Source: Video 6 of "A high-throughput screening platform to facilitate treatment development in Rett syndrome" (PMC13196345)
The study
The authors differentiate human stem cells carrying MECP2 mutations, which cause Rett syndrome, into astrocytes. They screen drugs and siRNAs using a mitochondrial membrane potential assay, then follow up selected candidates with other tests, including live calcium imaging.

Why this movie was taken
It belongs to a set comparing wild-type astrocytes, MECP2-mutant astrocytes, and mutant astrocytes transfected with siRNA against LRRC17, a gene encoding a secreted protein (a pool or one of four single siRNAs, filmed three days later). The file has no caption; by file order it is probably a single siRNA, perhaps #3. The mutation is given as R294X in the figure legend but T158M in the text. Cells are loaded with Fluo-4, a dye that brightens as cytosolic calcium rises. The single panel is in false colour, apparently blue for low and red for high signal. The printed clock runs 00:00 to 04:25 (apparently min:s) over 266 frames, about 1 s apart, although the methods state 2 s. Scale bar 100 µm.

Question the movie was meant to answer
What spontaneous calcium activity, if any, do these siRNA-treated mutant astrocytes show, in which cells, and how often?

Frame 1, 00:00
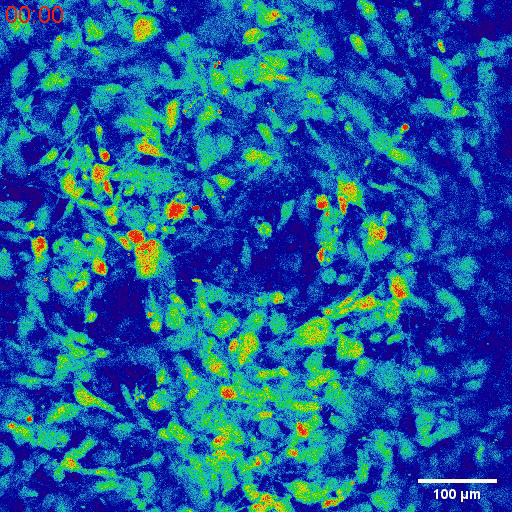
These MECP2-mutant human astrocytes form a crowded, uneven network: compact and spindle-shaped somata, broad flat cells, and thin processes crossing cell-poor gaps. Astrocytes normally signal with calcium rather than action potentials. Transmitters or ATP acting on G-protein-coupled receptors generate IP3, which opens ER calcium channels; SERCA and plasma-membrane pumps then restore baseline over seconds to tens of seconds. Gap junctions and released ATP can carry a rise to neighbours. In other Rett astrocytes, ER calcium handling is reported to be abnormal, with altered spontaneous activity. Here siRNA should have lowered LRRC17, although nothing in the frame reports knockdown. The recording asks whether calcium rises without an added stimulus, in which cells and how often.

At this first moment the Fluo-4 signal is strongly heterogeneous: most somata and flat cells are low to intermediate, while scattered compact cells, some clustered beside the gaps, are very bright. Those cells could be caught mid-transient, hold chronically raised calcium, or be stressed. Because Fluo-4 is single-wavelength, they may also simply be thicker or have taken up more dye. A single frame cannot separate these. Only a soma that brightens and then recovers relative to its own baseline will count as active.

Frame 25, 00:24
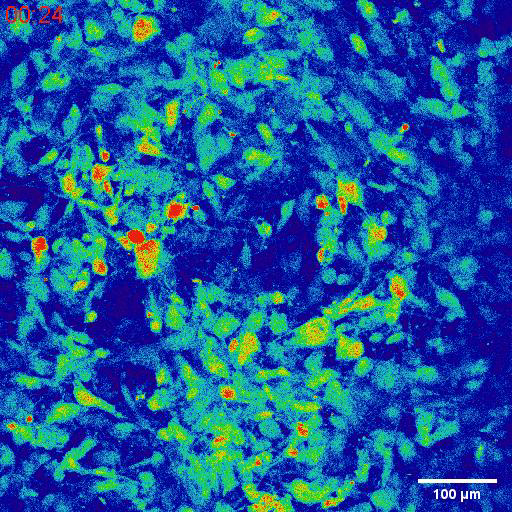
Most of these astrocytes hold a steady cytosolic calcium level over these 24 seconds, with no wave crossing the network. Most of the cells that started bright are still bright, which argues against their all having been caught in a brief transient. Sustained calcium, heavier dye loading or greater thickness remain possible.

The clearest exception is a compact cell beside the left gap, touching a large bright cell. Its Fluo-4 signal builds gradually until it fills the soma near the top of the scale, while its large neighbour barely changes. This slow, unshared rise could reflect ER release or calcium entry outpacing the pumps, but stress is also plausible, and without recovery it is not yet a transient. A smaller rise appears in one part of a cell pair below the right-hand cluster.

Several somata in the dense lower region dim slightly. They may be returning toward baseline, but bleaching or focus drift could do the same.

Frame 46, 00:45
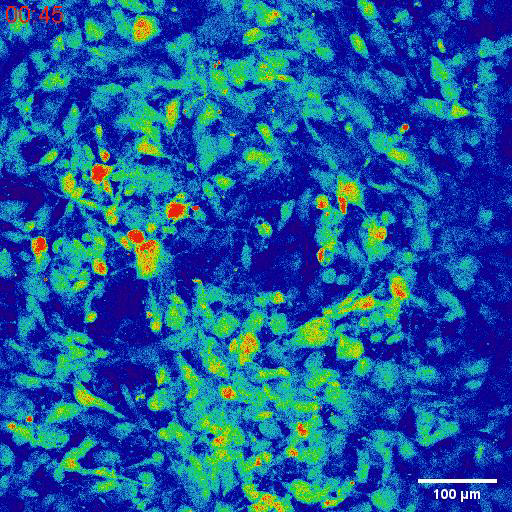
Individual astrocytes continue to change calcium independently, and one now appears to complete a slow transient. In the cell pair below the right-hand cluster, the part that had risen by 00:24 falls back toward the level of its partner. A rise and recovery within about 25 s fits ER release followed by SERCA and plasma-membrane pump clearance, although the movie does not identify the calcium source.

The largest new rise is in a triangular soma near the upper right border, which starts at about 00:28, reaches a raised level by 00:38 and holds it. The cells pressed against it do not follow. A slower rise continues in a compact soma of the upper-left cluster, whose Fluo-4 signal spreads from part of the cell to nearly all of it. The small cell just below it dims instead, so calcium is not visibly passing between them.

The soma beside the left gap peaks at about 00:28, then loses a little signal while staying high. That is a prolonged plateau, perhaps from sustained entry or weak clearance, not yet a recovery. Most other cells hold steady, and no wave crosses the network.

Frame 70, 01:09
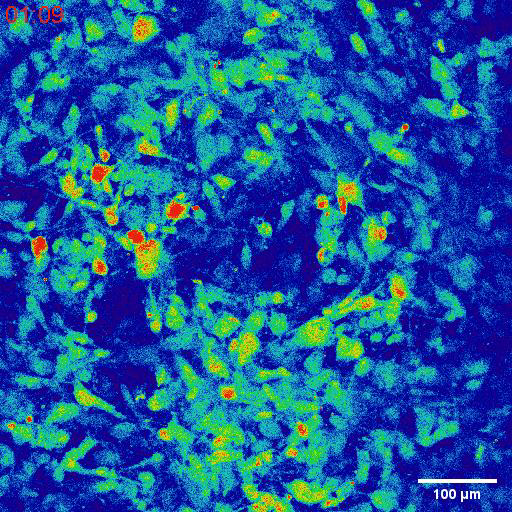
Calcium activity stays sparse and local, with rises and falls in separate cells of the dense lower network. At its left edge, a soma that was intermediate at 00:45 climbs toward the top of the scale late in the interval. Near the upper border of this region, a rounded cell brightens at one edge only in the last few seconds. This could be ER release starting in one subcellular domain, though an overlapping process could look the same. Neither has recovered, so neither counts yet as a complete transient.

On the right of this region an elongated soma that had been raised since 00:00 drops within about 10 s, from 00:52 to 01:02, which looks like clearance catching up after a long elevation. A small cell near the lower border rises at about 00:48 and is starting to fall by 01:09. Elsewhere a large bright soma dims gradually while the small cell touching it brightens slightly. These opposite trends argue against bleaching or focus drift as the only cause.

The soma beside the left gap and the compact soma of the upper-left cluster both stay high. For the first, plateau now fits better than transient: slow clearance, sustained entry or stress remain possible. No wave crosses the network.

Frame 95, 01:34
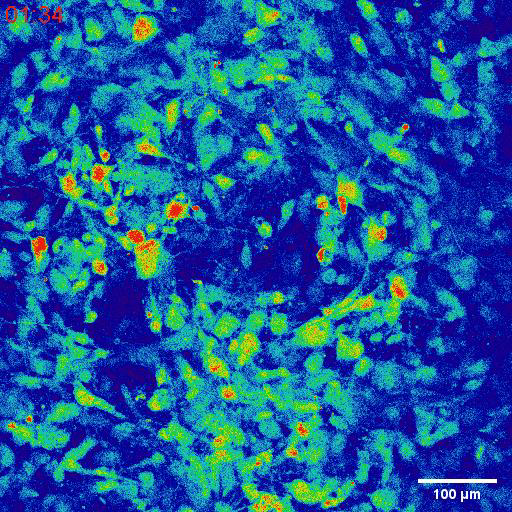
Several astrocytes now return toward baseline, so these cells do show spontaneous transients, though brief and confined. The two lower-region rises left open at 01:09 both reverse: the left-edge soma falls back to intermediate, and the rounded cell's bright edge fades within roughly 15 s without the rest of the cell following. That favours a local calcium microdomain, although an overlapping process remains possible. A spindle-shaped soma nearby rises from about 01:14, peaks near 01:25 and has begun to fall.

A new event is followed almost from start to finish at the tip of the elongated cells below the right-hand cluster. Fluo-4 there jumps to near the top of the scale between 01:17 and 01:20, holds for a few seconds, and is most of the way back by 01:30. The stretch of cell next to the tip rises weakly with it, while the soma farther along stays level. Calcium therefore seems to be released or admitted at the tip and to fade out along the cell before reaching the soma.

In the upper-left cluster, the compact soma declines as a neighbour to its left brightens; no spread between them is visible. The soma beside the left gap keeps its plateau, and no wave crosses the network.

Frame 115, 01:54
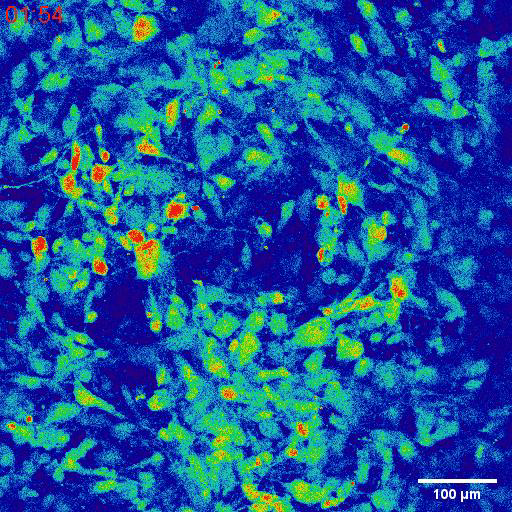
The clearest soma event yet arises in the upper-left cluster, where a spindle-shaped astrocyte that was near the network's low-to-intermediate level raises its cytosolic calcium. Its Fluo-4 signal starts to build at about 01:38, is halfway up by 01:45, and fills most of the soma near the top of the scale by 01:54, with no recovery yet. IP3-driven ER release, possibly sustained by entry, would fit a rise over about 15 s. The compact cells next to it were already high, and nothing shows this rise passing to or from them.

A long thin process crossing the cell-poor area to the left of this cluster brightens in the same seconds. It is strongest at its far end, which is halfway up by about 01:42, a few seconds before the spindle soma. Calcium is therefore unlikely to be spreading into the process from this soma; it more probably starts farther out, perhaps in another cell whose body lies outside the field.

Elsewhere, a cell at the upper left of the left gap shows a briefer transient that peaks near 01:50, while two right-hand somata lose part of their bright area, probably as pumps clear calcium. The plateau cell beside the left gap stays high, most other cells hold steady, and activity remains asynchronous.

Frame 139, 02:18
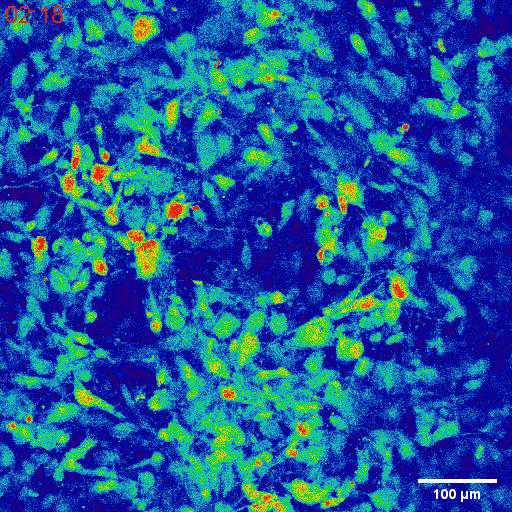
The spindle-shaped astrocyte of the upper-left cluster holds its raised calcium rather than recovering. Its Fluo-4 signal peaks around 01:57, then sags, leaving less of the soma at the top of the scale by 02:18, but it remains far above its level before the rise. Release or entry must therefore still be nearly matching SERCA and plasma-membrane pumps. The long process to the left of the cluster behaves differently: it fades abruptly at about 02:09 and loses most of its gain. This mismatch gives no support to the two being one cell.

The main new rise is in one cell of the right-hand column, whose signal climbs slowly and steadily from about 02:00 and is still rising at 02:18. A climb over tens of seconds points to gradual entry or store leak outpacing clearance rather than a single abrupt release. The cells stacked above and below it change little.

The long-plateau soma beside the left gap loses some signal, as do its large neighbour and other compact cells nearby. Slow clearance is plausible, but the loss is small and bleaching could contribute. Most astrocytes hold steady, and no wave links these events.

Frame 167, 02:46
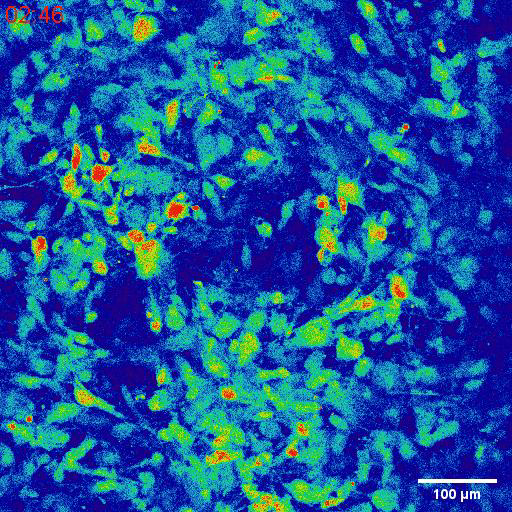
The dense lower network now produces a clear new calcium rise. An intermediate soma near its lower border starts to brighten at about 02:20, steps up within several seconds, climbs again to a peak near 02:46 and is still high. A small spot just above it brightens a few seconds after the start. Spread through a gap junction or released ATP could explain that delay, but both may equally be parts of one cell or independent events. The sustained phase suggests that release or entry is still matching pump clearance.

Two other slow responses share this interval. The right-hand-column cell keeps climbing and peaks at about 02:40. The elongated soma on the right of the lower network, low since about 01:00, rises again over a few seconds from about 02:40, so that cell can enter its raised state more than once.

In the upper-left cluster the spindle-shaped cell returns to its maximum at about 02:27, dips near 02:39 and is rising again. A rhythm of roughly 25 to 30 s riding on a raised level would fit cyclic ER release and refilling while entry keeps the baseline up. A small cell beside the compact soma there completes a transient by about 02:40. These cells are not in step, most other astrocytes hold steady, and no network-wide wave appears.

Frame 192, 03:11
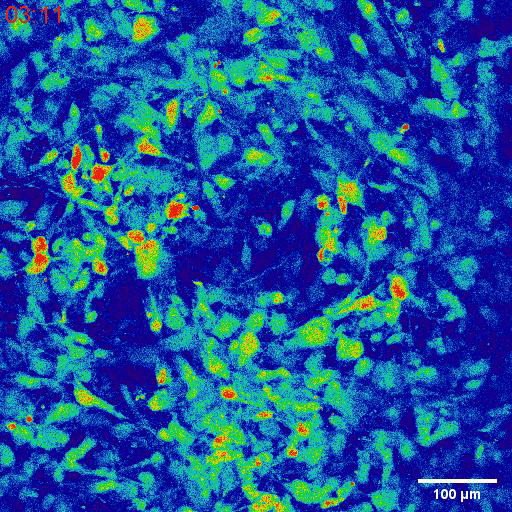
A sharp calcium transient starts at the left margin of the network, beside the ring of flatter astrocytes. One cell sits at an intermediate level until 02:55; by the next second its Fluo-4 signal fills the soma near the top of the scale, and short processes brighten with it, one pointing toward the ring. The high area then shrinks, and by 03:11 the cell has begun to recover. A jump within one frame followed by slow decay fits regenerative IP3-receptor release from the ER, then pump clearance. The cell touching it above was already high and changes little. The nearest ring cells brighten modestly over the next several seconds, though part of the ring was already rising, so weak local spread is possible but not shown.

In the lower network, the soma that rose at about 02:20 is roughly halfway back down. The spot above it stays high, so the two probably clear calcium separately. A soma at the left border of this network has risen slowly and is near its peak.

The spindle-shaped cell of the upper-left cluster dips near 03:03 and rises again by 03:11, continuing its slow oscillation. In the central gap, a thin process below the small cell lights up for only a few seconds around 03:08 to 03:11, with no soma visibly following.

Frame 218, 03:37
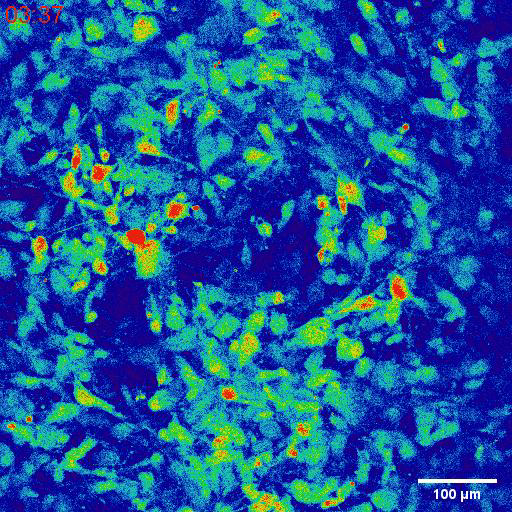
The strongest calcium rise in this interval comes from the compact soma touching the large bright cell beside the left gap, the same cell that held the long plateau. Its Fluo-4 signal, partly faded by 03:11, jumps between 03:19 and 03:21 to fill the soma at the top of the scale, and is only slightly reduced at 03:37. Fine processes, mainly on its gap-free side, brighten with the jump, which suggests calcium rises in its branches too. Regenerative ER release sustained by entry would fit, but so would calcium overload in a stressed cell. Saturation hides the true peak. The large neighbour barely changes, so contact alone does not pass the signal on.

A small cell about 50 µm away, toward the central gap, jumps at about 03:30, and the small cell inside the central gap rises a few seconds later. This order would suit a diffusing signal such as ATP, but cells closer to the source do not respond, so coincidence is equally likely.

The left-margin cell keeps clearing calcium: about a third of its rise remains at 03:24 and about a tenth at 03:37, giving a transient of roughly 25 s at half height. Nearby, a long thin process reaching toward the upper-left cluster becomes visible only at the end; its parent cell is unresolved. Most other astrocytes hold steady.

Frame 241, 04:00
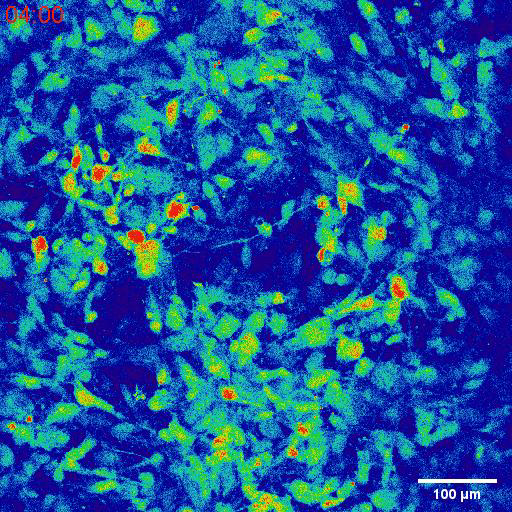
Calcium now travels along a fine process crossing the cell-poor central gap. The rise starts at about 03:45 just beside the small cell in the gap, which had itself brightened some ten seconds earlier. It then runs away from that cell along the process, covering about 80 µm by 03:51, and also appears a little later on the right-hand side. That is about 12 µm/s, or half that if frames are 2 s apart. Waves of roughly 9 to 23 µm/s are reported in cultured astrocytes (PMC5640625), so regenerative release carried along an astrocytic process fits. An action potential would appear all along it within one frame, although slow calcium spread in a neurite cannot be excluded. The small cell is the best candidate for the parent, but a process passing over it would look similar.

In the upper-left cluster, a small cell beside the bright compact soma rises to a peak at about 04:00, and the spindle-shaped cell reaches another maximum near 03:53. Two cells near the right side of the field also rise early in the interval. The upper left-margin cell brightens slightly, but its lower partner, which had the sharp transient, does not.

The plateau soma beside the left gap loses about a quarter of its saturated area, so clearance has clearly begun. Most somata hold steady.

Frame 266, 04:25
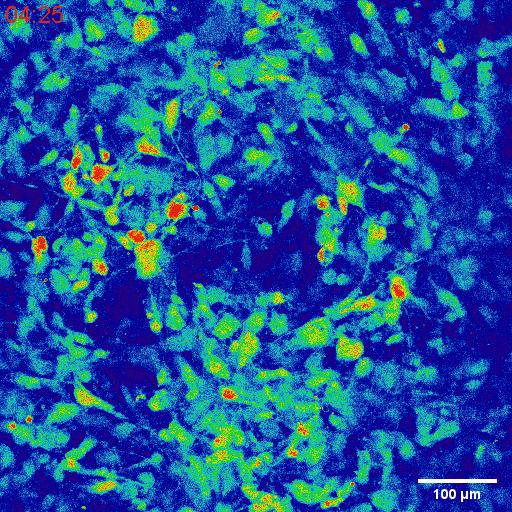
Calcium again rises in a fine process as the recording ends. The process crossing the central gap fades slowly. A beaded one between the upper-left cells and that gap then lights up at about 04:20, first at its bead and lower end, and within some two seconds up to a spindle-shaped soma. The near pole of that soma had been brightening since about 04:06 and brightens further now, so this soma is probably the parent, with calcium rising at the pole and out in the branch before joining up.

Some somata also change. One near the lower left border climbs steadily to its highest level at the end, and a small cell on the lower right jumps at about 04:08. In the cell pair below the right-hand cluster, the part that gave the first transient at about 00:24 rises again to a peak near 04:12, a clear repeat. The spindle-shaped cell of the upper-left cluster dips at 04:06 and recovers by 04:14, continuing its oscillation. The plateau soma beside the left gap loses more signal, while the large neighbour brightens modestly near their contact; delayed transfer, coincidence or overlap are all possible.

Overall, this field shows sparse, asynchronous activity: most cells stay steady, a minority rise once or occasionally, over seconds to tens of seconds, and no network-wide wave appears. Without matched controls, none of this can be attributed to LRRC17 knockdown.

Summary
Astrocytes raise cytosolic calcium by releasing it from the ER or admitting it across the membrane, then lower it with SERCA and plasma-membrane pumps. Fluo-4 shows the rise but not its source. Here most cells keep their starting level, including several bright from 00:00, while a minority change independently. Part of a cell pair below the right-hand cluster rises by 00:24, recovers by 00:45 and rises again near 04:12. The elongated cells there show a brief event at their tip, peaking at 01:20 and mostly over by 01:30. The upper-left spindle-shaped cell rises from about 01:38 and never recovers; it oscillates on a raised level, with maxima every 20 to 40 s. A right-hand-column cell climbs slowly from 02:00 to 02:40. A lower-network soma rises at 02:20 and is half recovered by 03:11. The left-margin cell jumps at 02:56 and is nearly recovered by 03:37. The plateau soma beside the left gap peaks at about 00:28, fades, then jumps at 03:20. Calcium also travels along fine processes. No network-wide wave appears.

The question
Partly answered. These cells show spontaneous calcium activity that is sparse, asynchronous and mostly confined to single cells or parts of cells. It appears in the upper-left cluster, left margin, left gap and right-hand column, in scattered somata of the lower network, and in fine processes. Among about 220 cell-body-sized regions, at most about a quarter show a rise and fall, and under one in ten by a stricter threshold. Nearly all of these rise once in 04:25. The spindle-shaped cell and a small neighbour in its cluster repeat. Events last about 15 to 55 s at half height, or twice that if the methods' 2 s interval is correct. For comparison, a study of human R294X astrocytes found 30% oscillating, against 18% of wild-type, at 0.74 per minute in active cells (PMC5902163), but detection and scaling differ. Cell identity, knockdown and treatment effect cannot be read here.

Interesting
In the central gap, calcium runs along a fine process from beside a small cell at about 12 µm/s (03:45 to 03:51), in the range of cultured astrocyte waves (PMC5640625) and far too slow for an action potential. I am confident of the spread, moderately of the astrocytic reading. GFAP and TUBB3 staining after imaging, tetrodotoxin and calcium-free medium would test it.

The upper-left spindle-shaped cell oscillates on a lasting plateau, which could mean cyclic ER release with continued store-operated entry, an entry pathway reported to be raised in Rett astrocytes (PMC5902163). Confidence is high for the rhythm, low for the cause. Blocking store-operated entry, with Fura-2 for ratiometric calcium, would test it; TMRM with a viability dye would show whether such cells are failing.

Contact rarely shares calcium clearly: the plateau soma's neighbour barely responds at first, and the ring beside the left-margin cell brightens only slightly. Weak gap-junction coupling is possible, but saturated neighbours would look similar. My confidence is moderate for the pattern, low for the cause. Dye transfer or single-cell IP3 uncaging, with and without carbenoxolone, in wild-type and mutant cells would test it.

